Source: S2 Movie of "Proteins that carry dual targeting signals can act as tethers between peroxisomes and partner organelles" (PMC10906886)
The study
The authors use fungi, mainly the budding yeast Saccharomyces cerevisiae, to ask how proteins with targeting signals for two organelles are sorted, and whether they affect contacts of peroxisomes with mitochondria or the endoplasmic reticulum (ER).

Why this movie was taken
It compares peroxisomes in living cells of a control and three gene deletion strains. Layout, from the labels: control top left, Δpex30 top right, Δget2 bottom left, Δmdm10 bottom right. Pex30 is an ER protein linked to peroxisomes, Get2 belongs to the pathway inserting tail-anchored proteins into the ER, and Mdm10 is part of an ER–mitochondria contact complex. The grey-white signal is a fluorescent peroxisome marker; the caption does not name it (possibly mCherry-PTS, a peroxisomal matrix marker). Dashed lines appear to be cell outlines. Exposure and gain differ between strains (75–100 ms; gain 23–79), so brightness should not be compared across panels. Methods state that movies represent 40 s; frame interval is not given. Scale bar length is not stated.

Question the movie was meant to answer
How do peroxisomes move in each deletion strain compared with control cells?

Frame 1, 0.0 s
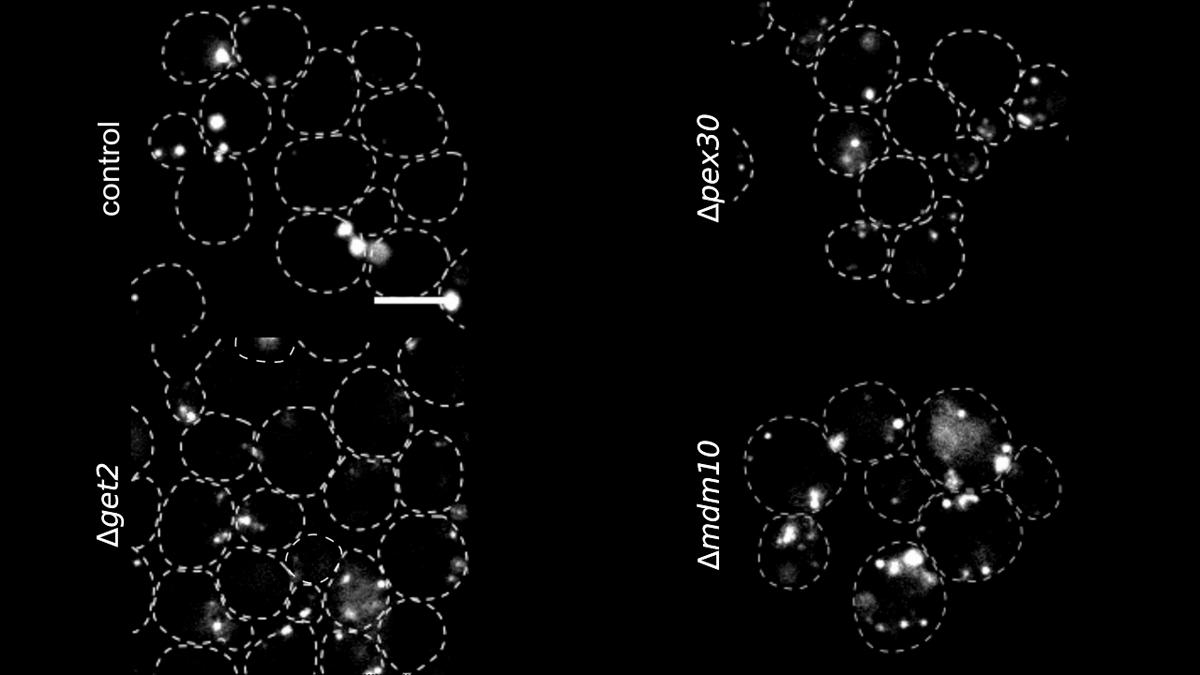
Peroxisomes in budding yeast are small, single-membrane organelles that break down fatty acids, and here a fluorescent marker, probably imported into their matrix, shows each one or a tight group as a spot. From other work, Inp1 anchors some peroxisomes at the mother cell cortex, while Inp2 links others to the myosin Myo2, which carries them along actin cables into the bud. Contacts with ER and mitochondria could further restrain them. The deletions probe this balance: loss of Pex30 disturbs an ER site linked to peroxisomes, loss of Get2 impairs insertion of tail-anchored proteins into the ER, and loss of Mdm10 disrupts ER–mitochondria tethering and mitochondrial shape.

At the start, control cells hold few distinct peroxisomes, mostly near the cell edge, and many cells show none, perhaps because theirs lie outside the focal plane. Δpex30 cells contain small spots and fainter groups, some in small cells that may be buds. Δget2 peroxisomes lie largely at the periphery. Several Δmdm10 cells carry many peroxisomes, clustered or strung along the cortex. The diffuse haze in some mutant cells could be unimported marker, out-of-focus organelles or autofluorescence. One frame cannot separate tethered from mobile peroxisomes; later positions must do that.

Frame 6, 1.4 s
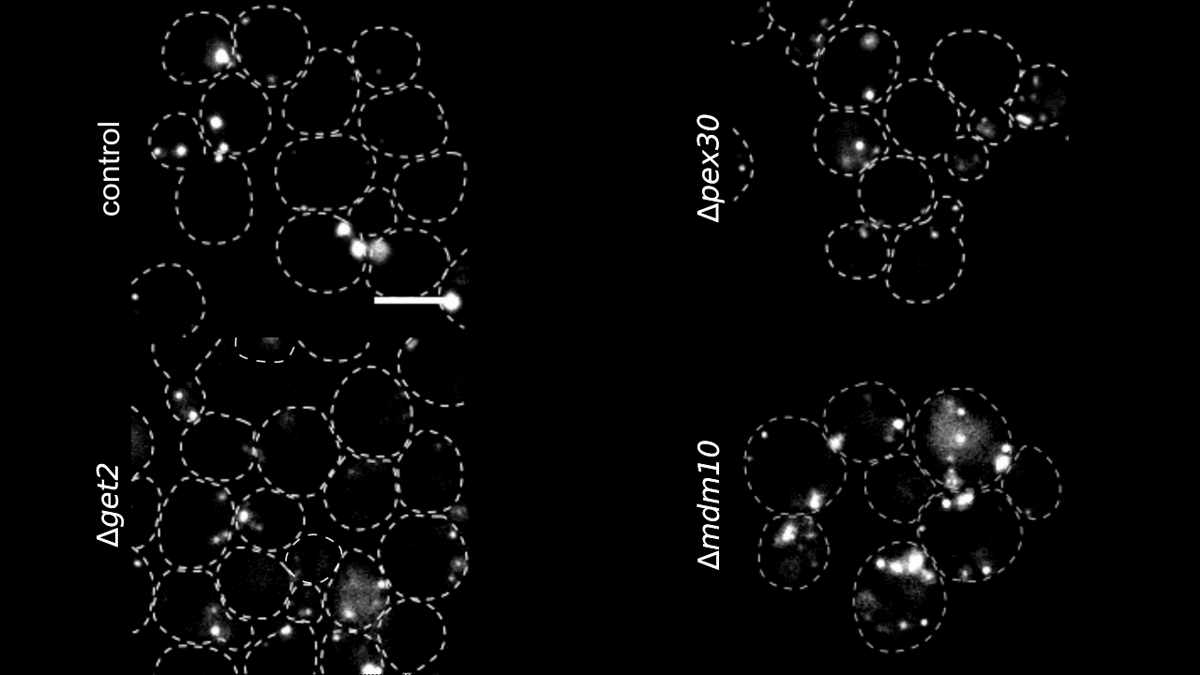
Most control peroxisomes hold their places, apart from slight jitter, as expected of organelles held at the cortex or hemmed in by neighbouring organelles. This interval cannot identify what holds them, and Inp1 is only one candidate.

The mutants show more local rearrangement, but only in some cells. In a small Δget2 cell, probably a bud, two nearly touching peroxisomes separate: one moves across the cell while the other stays near the edge. In Δmdm10, the large cluster in the lowest cell reshuffles without dispersing, so its members are probably loosely associated. A distinct peroxisome also appears within the hazy region of another Δmdm10 cell, more likely by moving into focus than by forming anew so quickly. Many cortical Δmdm10 peroxisomes barely move, so losing Mdm10 does not free them all. In Δpex30, a few spots shift or sharpen while others stay put.

These short displacements could reflect diffusion, cytoplasmic stirring or brief Myo2 pulls; sustained directed travel is not yet evident.

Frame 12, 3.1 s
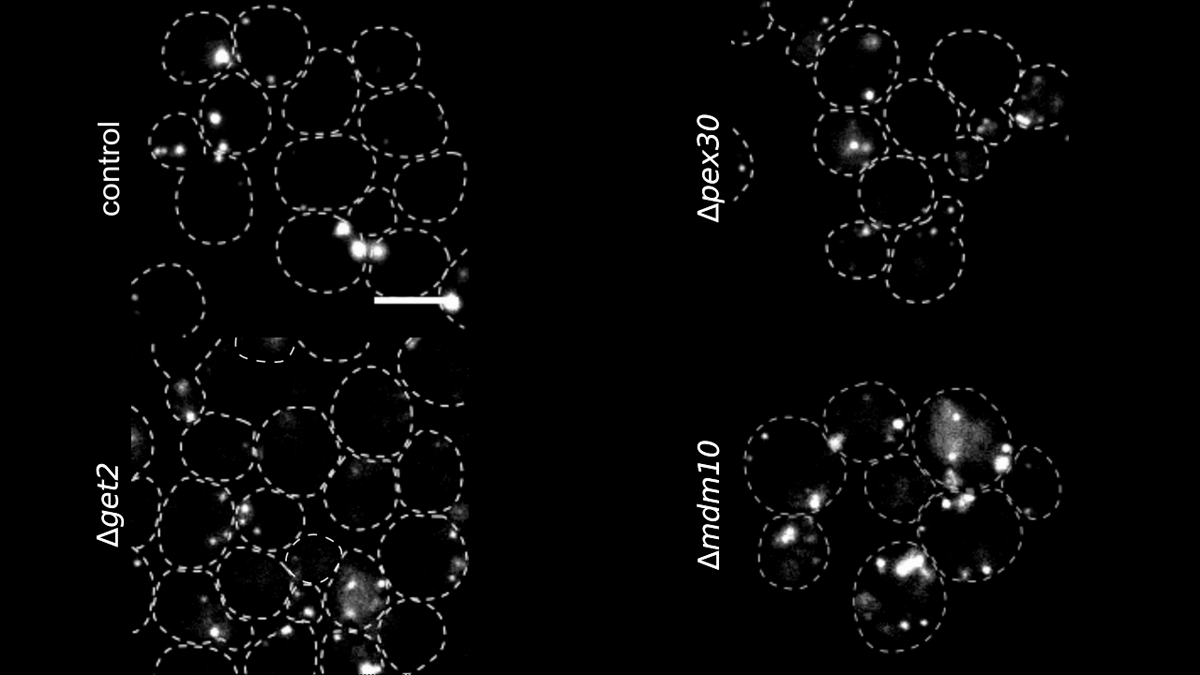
Peroxisomes in all four strains still move mainly in short, local excursions. In the hazy Δmdm10 cell, the central peroxisome noted earlier drops out of view within about half a second; about a second later, spots appear nearer the group at the cell's base, and one remains. This could be the same organelle returning after moving through depth or a neighbour coming into focus, so it is not proof of directed transport. In the lowest Δmdm10 cell, the cluster repeatedly opens into separate spots and closes again, which supports loose association, while cortical peroxisomes elsewhere stay put.

In the small Δget2 cell, the peroxisome that had moved away blurs as its partner stays at the edge, probably because only one is restrained. Δpex30 peroxisomes are livelier: in the cell at the far side of the group, small ones change places and an upper one fades while an elongated group holds the base, and in the tiny cell beside it a cluster keeps turning over.

Control peroxisomes largely hold position, but one beside the bright pair sharpens, probably by moving into focus. Even control organelles therefore have some freedom, and no sustained run along actin is evident.

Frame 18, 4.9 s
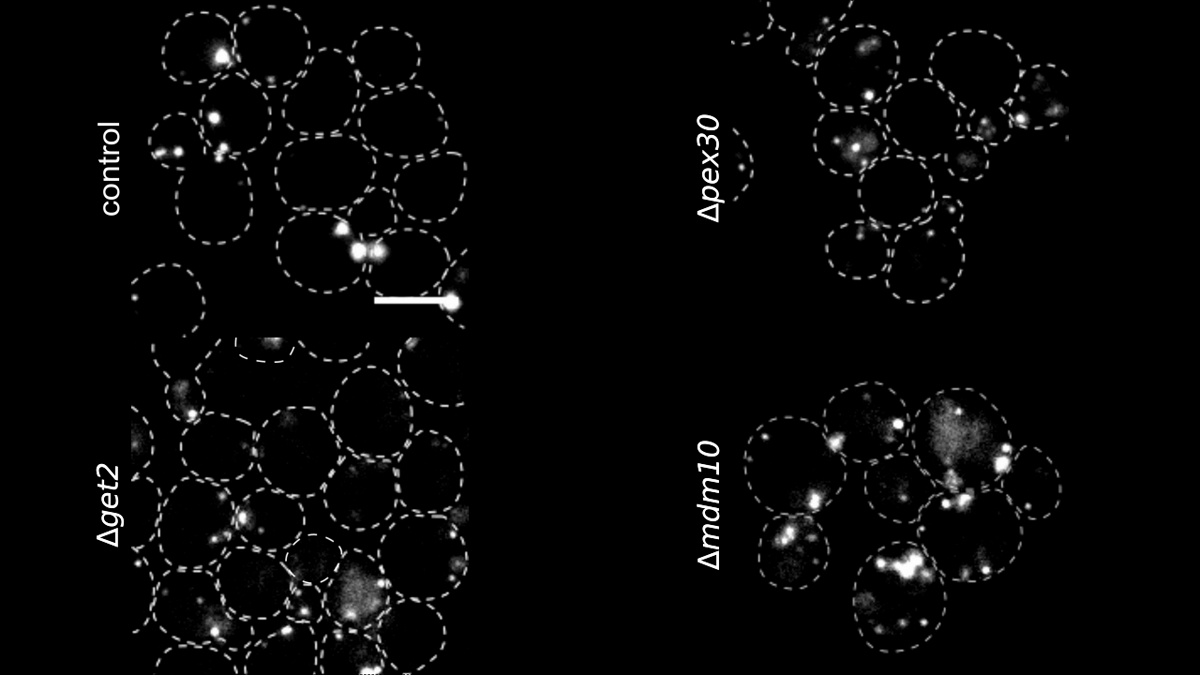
Control peroxisomes remain confined while the clearest rearrangement is now in Δpex30. In the hazy Δpex30 cell, a small peroxisome comes into view beside a brighter one, toward the top of the cell, then between 4.0 and 4.3 s is replaced by a spot on the bright one's outer side, while the bright one barely shifts. If this is one organelle, it skirted its neighbour quickly, by diffusion in uncrowded cytoplasm or a brief Myo2 pull; two organelles trading focus would look the same. Loss of Pex30 therefore does not visibly free every peroxisome even within one cell.

In Δmdm10, the lowest cell's cluster keeps loosening and regrouping, and the spot near the hazy cell's base disappears at the end, as expected if it drifts through depth. In the hazy Δget2 cell, the upper internal peroxisome fades from view, while several at the cell edges hold position. No sustained run toward a bud is visible in any strain.

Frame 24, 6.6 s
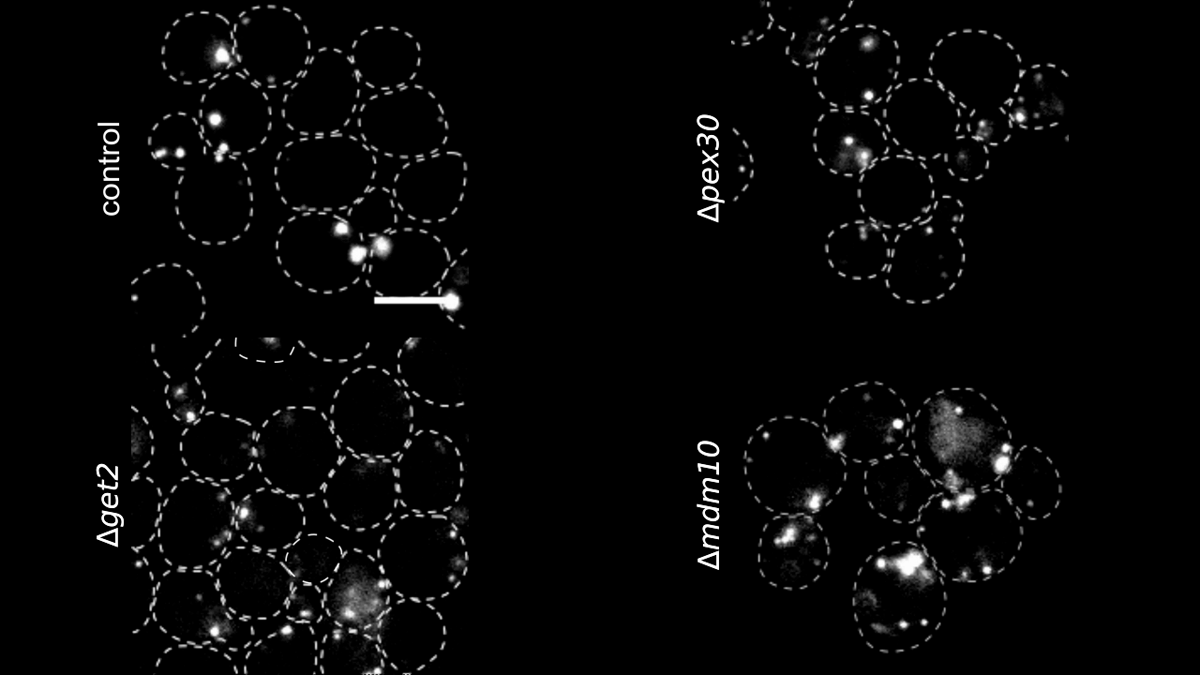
Peroxisomes that looked restrained now show some freedom, even in control cells. The two members of the bright control pair ease apart in opposite directions, each by only a few hundredths of a cell's width, with the one that had sharpened earlier moving farther. They appear to lie on opposite sides of a cell boundary, so their earlier contact was probably only apparent, and these short shifts look like slack within a confined region rather than a motor-driven run. Other control peroxisomes stay put.

In the hazy Δpex30 cell, the single bright peroxisome and its faint outer neighbour give way, from about 5.7 s, to two spots set diagonally inside the cell. The bright organelle may itself have moved, which weakens my earlier suggestion that it was held, although neighbours exchanging focus remain possible.

In the small Δget2 cell, the peroxisome sharpens again opposite its edge-bound partner, supporting drift through depth. The lowest Δmdm10 cell's cluster stays together as its shape shifts, while most cortical peroxisomes hold position.

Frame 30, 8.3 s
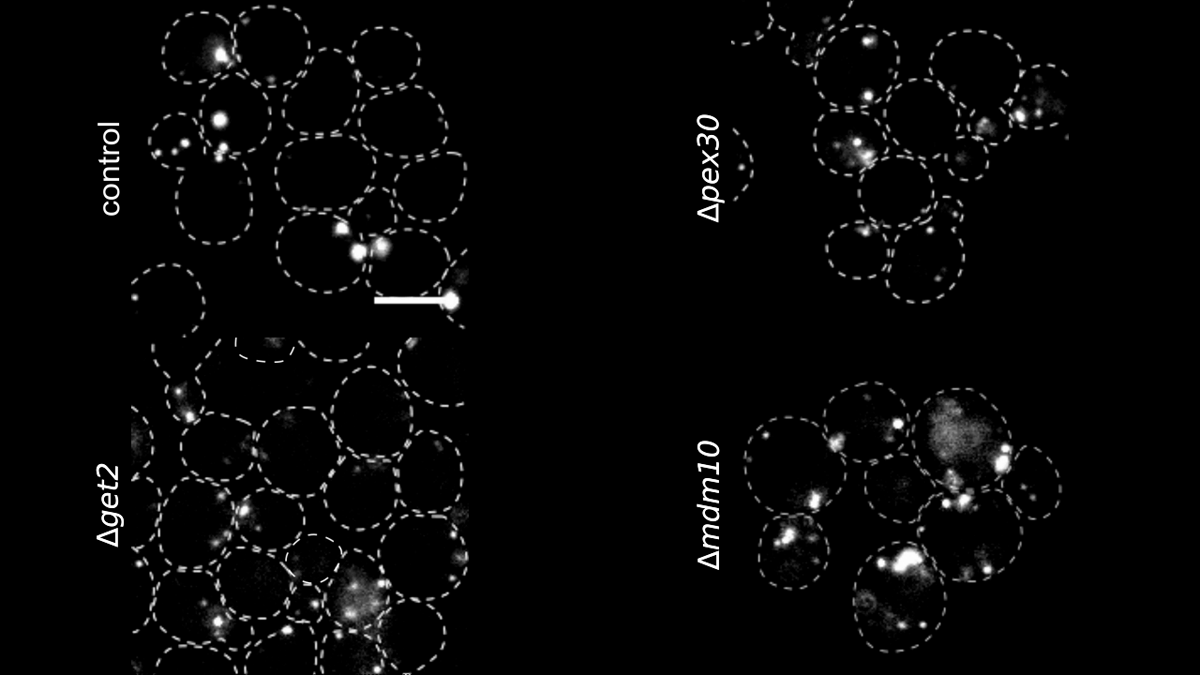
Control peroxisomes are more mobile than the earlier frames suggested, though they still travel only short distances. In the small control cell at the edge of the group, a dim peroxisome beside the one at the cell edge separates at 7.4 s and crosses toward the bright peroxisome by 8.3 s, as the bright one itself starts moving inward. Two bodies had been briefly resolvable at that edge since about 2.3 s, so this is one organelle leaving another rather than fission. The bright control organelles elsewhere barely move.

In the tiny Δget2 cell beside the hazy one, a bright peroxisome leaves the base and drifts about a quarter of the cell's width, which slow diffusion or a brief pull could explain. In hazy Δget2, the upper internal peroxisome reappears.

In the hazy Δmdm10 cell, a peroxisome at the top of the haze persists to 7.7 s, while another appears centrally at 7.1 s and a spot then lies at the haze's side; by 8.0 s none is visible there. Such rapid turnover fits organelles passing through the focal plane, while those at this cell's cortex stay put. The lowest cell's cluster keeps changing shape without dispersing.

In hazy Δpex30, the diagonal pair blurs, then returns as a tighter group. No bud-directed run is visible.

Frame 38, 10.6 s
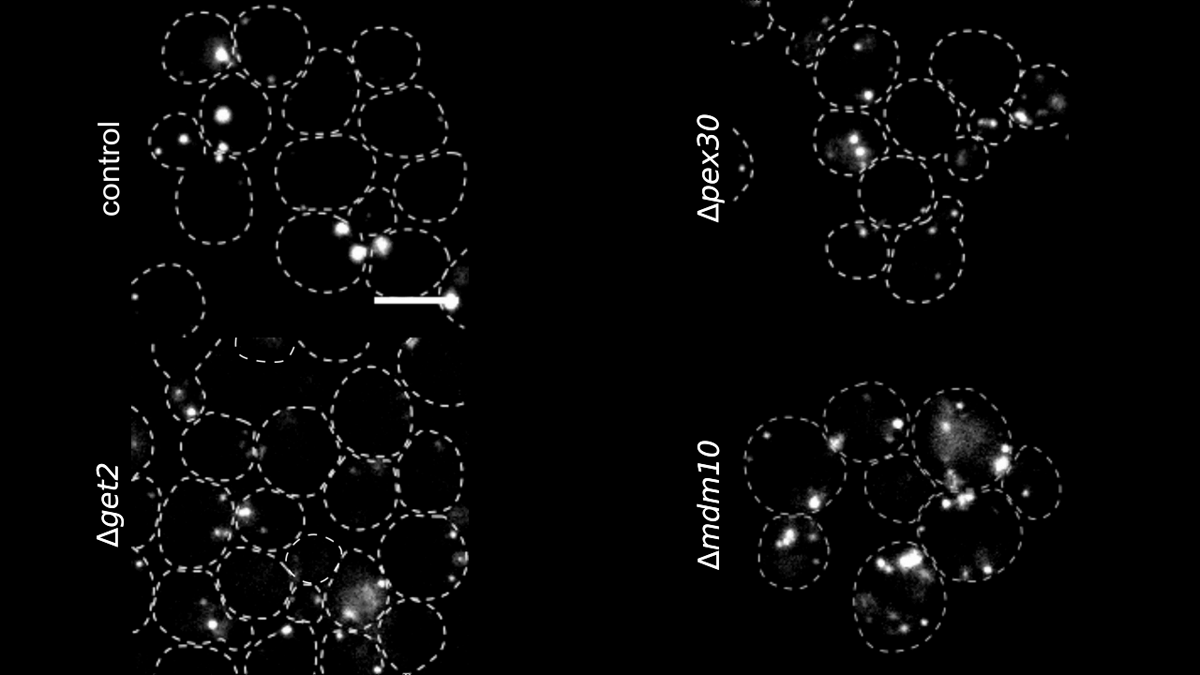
Control peroxisomes now show clear movement within their cells. In the small control cell, the dim peroxisome that crossed the cell touches the bright one by 8.9 s and is no longer separate after about 10 s, while the bright one keeps moving inward. The single bright peroxisome in the neighbouring cell also begins to creep away from its side. Both are slow and short enough for diffusion or drift with an attached membrane; no bud-directed run is visible.

In the hazy Δmdm10 cell, a peroxisome near the top edge reappears by 9.1 s, fades around 10.3 s and returns at almost the same place, with another spot now visible within the haze. This repeated return suggests a locally confined organelle bobbing in depth, so I earlier leaned too far toward free passage. Cortical groups nearby remain in place, while the lowest cell's cluster persists and spots scattered beneath it become clearer.

In Δpex30, the hazy cell's group resolves into two peroxisomes, and the upper spot of the cell above it gives way to a dimmer one slightly farther inside, while that cell's lower peroxisome stays put. Neighbours in one cytoplasm therefore differ in freedom, perhaps through different tethering.

In hazy Δget2, the upper internal peroxisome fades again while edge ones persist.

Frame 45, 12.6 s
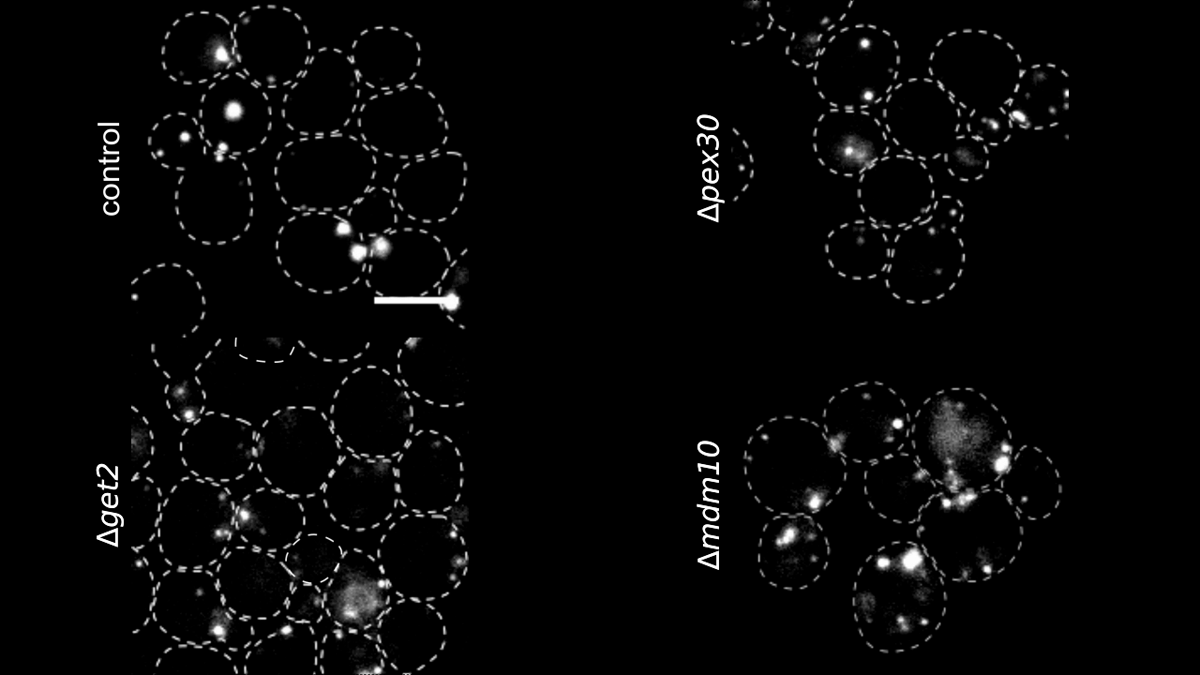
A control peroxisome makes a quick displacement: the single bright one in the cell beside the small control cell, which had been creeping from its side, pauses until about 11.4 s and then moves toward the cell's middle by about a sixth of the cell's width, most of it between 12.0 and 12.6 s. It is evidently not rigidly anchored. A jump after a slow creep could reflect a brief Myo2 pull or movement of attached ER or mitochondria, though diffusion with a loosened tether is also possible. The peroxisomes below it stay put.

In Δmdm10, the lowest cell's cluster extends as a chain and then leaves two main bright bodies, so its members remain associated while spacing out. The hazy cell's interior spots fade, whereas its cortical groups persist. Peroxisomes also appear at the edge of the central cell from 12.3 s, probably entering focus.

In Δpex30, the hazy cell's pair is replaced by one spot, while the cell above regains a sharp upper peroxisome. In the far-side cell, a blurred bright body sharpens and slides outward. In Δget2, one peroxisome shifts slightly toward its cell's edge.

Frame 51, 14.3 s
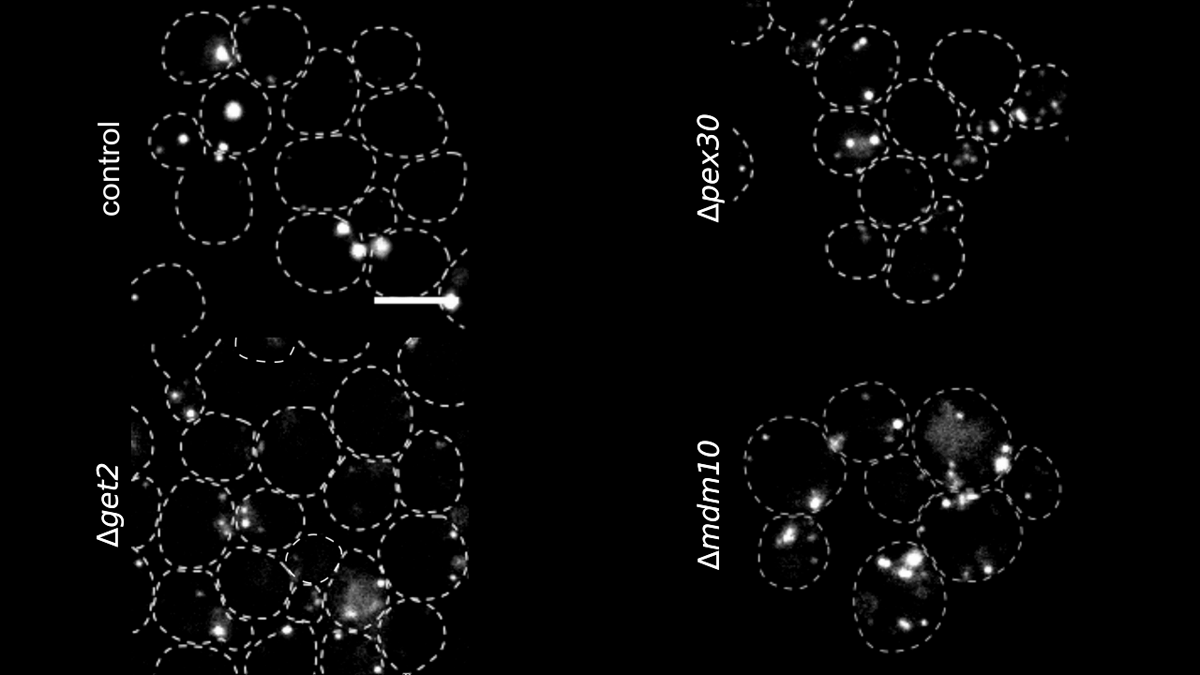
Control peroxisomes hold position, and the bright one that moved inward now stays near the cell's middle. It made a brief excursion rather than a sustained run, and it may have reached a resting place or been pulled for a moment by Myo2 or an attached organelle.

Mutant peroxisomes rearrange more. In the hazy Δpex30 cell, a lone bright peroxisome gives way between 13.4 and 13.7 s to two side by side; the outer one then stays near the cell edge. Fission is possible, but a neighbour moving into focus better explains so abrupt a change and the similar alternations earlier. In the cell above, the upper peroxisome becomes a close pair as the lower one stays put, and a small neighbouring cell's blur resolves into several spots.

In Δmdm10, the lowest cell's cluster opens again into several bodies, reinforcing loose association. A peroxisome in the hazy cell re-emerges near its top edge from about 13.4 s and shifts slightly inward, consistent with confined bobbing. In the small Δget2 cell, the upper peroxisome sharpens again opposite its edge-bound partner.

